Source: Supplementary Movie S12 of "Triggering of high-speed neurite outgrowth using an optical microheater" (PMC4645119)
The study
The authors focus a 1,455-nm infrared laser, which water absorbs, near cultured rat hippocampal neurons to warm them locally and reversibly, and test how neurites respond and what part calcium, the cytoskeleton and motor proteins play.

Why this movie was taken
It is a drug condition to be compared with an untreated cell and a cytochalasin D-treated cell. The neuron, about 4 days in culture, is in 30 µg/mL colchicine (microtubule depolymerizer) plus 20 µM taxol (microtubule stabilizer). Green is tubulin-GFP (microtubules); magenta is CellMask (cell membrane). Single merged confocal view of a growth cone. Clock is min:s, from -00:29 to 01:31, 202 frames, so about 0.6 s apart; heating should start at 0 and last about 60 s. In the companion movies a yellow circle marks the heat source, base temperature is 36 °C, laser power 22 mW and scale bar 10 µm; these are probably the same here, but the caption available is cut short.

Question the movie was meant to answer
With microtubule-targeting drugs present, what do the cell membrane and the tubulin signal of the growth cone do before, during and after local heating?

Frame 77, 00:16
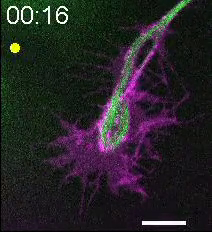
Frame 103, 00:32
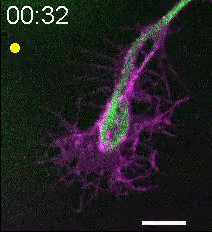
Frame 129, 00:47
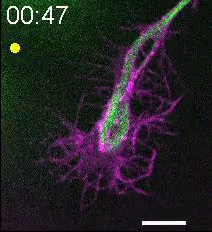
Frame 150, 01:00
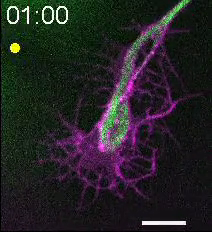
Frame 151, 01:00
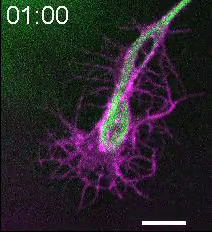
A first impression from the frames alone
The sheet perforates internally, leaving rimmed holes and an outer circumferential strand. Seen: many gaps are rounded and closed by membrane, and the distal side ends up with radial ribs joined by curved strands outside a row of holes. Ordinary withdrawal of the leading edge would open the sheet from outside. Known: growth cones contain radial actin bundles and transverse actin arcs. Inference: the thin sheet may fail between these stiffer elements, through loss of branched actin or raised myosin tension. The outer strand could instead be filopodia that later touched, or ventral membrane may have left the focal plane.

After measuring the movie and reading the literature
Heated growth cone turns from sheet to lattice
In one drug-treated nerve cell warmed for a minute, the thin sheet at its growing tip became a lace of rimmed gaps; most formed when moving protrusions bridged open bays, and about four of fourteen seemed to open within the sheet.

First, what could not be tested: there is no z-stack, no fluid-phase dye, no actin or myosin label, and one cell per condition. Whether the gaps pass right through the cell, and what opens them, is unknown.

The growth cone in this one cell does change from a sheet to a lace. Enclosed gaps go from none in all five pre-heating frames sampled to 13 at frame 111 and 16-19 after re-cooling. Veil beside the gaps stays at 0.87-1.05 after normalisation, no frames repeat, and gaps outlast the heat-dependent dimming, so focus loss or quenching is unlikely.

The first reader's account of how they form is only partly right. Of 14 gaps at frame 116, an automatic rule checks 'from sheet', 2 mixed, 6 bay. Two of the six were bays that had closed by about frames 52-69, leaving 4 of 14 as internal openings, one near the size limit and one in sheet that had advanced only after heating began. The best two, in the left lobe and right of the central domain, darken from veil level to background within sheet from about frame 81. A stricter tracking test goes further against internal opening and calls even these two 'bay' at one threshold. Bay closure is plainly visible: the bottom gap is bridged by frame 70 and an arc joins filopodia at about frames 103-112.

The outer strand is not the pre-heating edge, since 62-73% of its pixels were then outside the cell. But 62-73% were sheet by frame 75, so it may partly be left over from sheet that advanced early in heating. Its bright right-hand bar is a protrusion that swings in.

In the cytochalasin D cell, dark spots deepen inside flat veil. One falls from 177 (surround 187) to 29 (139) and recovers to 106 (193); a second recovers slightly; a third was already dim before heat and does not recover. The overall gap count there does not rise, and vacuoles remain possible. The control cell gains 2-4 late gaps, but had 2 at frame 11.

The source paper prints this lattice in Fig. S12b and describes only elongating filopodium-like structures; Fig. 5b pools loss into area change. Myosin II-dependent loss of veil actin between stable bundles is known under jasplakinolide, and rimmed holes in thin endothelial cells are known. What remains as new is the occurrence in a heated growth cone, in one cell: a new case of a known kind, of modest interest.

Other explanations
1. Internal perforation throughout with the old rim as the outer strand (first reader): about 10%. For: 4 of 14 internal openings; 62-73% of rim pixels were sheet by frame 75. Against: 62-73% of rim pixels were outside before heating; bridging is visible.
2. All gaps are closed bays: about 20%. For: strict tracking mostly calls 'bay', including the left small and right gaps at threshold 0.3. Against: at 0.25 those two gaps have 0.00-0.04 of pixels outside during heating, and spots R and L2 in S11 lie inside flat veil.
3. Vacuoles, macropinosomes or membrane lifted out of plane: can coexist with the main reading; perhaps 30% for spots R and L2 in S11 (residual signal, refilling), 15% for the three traced gaps here. Not excluded by any test available.
4. Focus drift, quenching or compression artefact: under 5%.
5. Colchicine + taxol, rather than heat, is the cause: cannot tell. Onset follows heating closely, but there is one cell. Control S10 lower growth cone also had 2 gaps at frame 11, 0 at frames 21-111, then 2-4 from frame 126.

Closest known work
Nearest: PMC3281045 (opened, passages): jasplakinolide on Aplysia growth cones depletes actin from the veil between filopodia near the leading edge, dependent on myosin II; veil-actin half-life 1-3 min, bundles more stable. Same: sheet material lost between persisting ribs. Differs: drug not heat, actin not membrane, no enclosed membrane gaps in the passages read.
PMC5490010 (opened, passages): transendothelial tunnels open in spread cells after actomyosin relaxation, bounded by an actomyosin cable, and reseal. Same: rimmed micrometre holes within a thin sheet. Differs: endothelium, toxin, known through-holes.
PMC8185649 (opened, passages): WAVE complex at saddle-curved membrane including hole rims. Not neurons or heat.
PMC4713067 (search abstract only): Arp2/3 inhibition transiently retracts growth-cone lamellipodia.
PMC4645119: source, opened; same movie.
What is left as new: the description of membrane gaps in a growth cone veil during brief local heating, in one cell, with some opening in sheet. Ten searches found no such report, but many hits were irrelevant, so the absence is weak.

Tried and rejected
- Strict 3D gap tracking: threshold-sensitive; it goes against internal opening (2-5 internal tracks of 15-20) and is reported as such.
- Per-pixel history: starts at frame 61, so it over-counts 'from sheet'; corrected from 6 to 4 of 14 using pictures.
- The claim that the outer strand is mostly assembled late was withdrawn: 62-73% of its pixels were sheet by frame 75.
- Gap count in cytochalasin D is flat (left box 2-4 before and during heating; right box 1-3): pre-existing loops dominate, so the count does not show new gaps; the spot evidence rests on three profiles chosen by eye.
- Local depth map in S11: edge pixels dominated.
- Control S10 upper growth cone: transient enclosed areas only (0-3).
- S1 saturated, S3 bright-field: not testable.

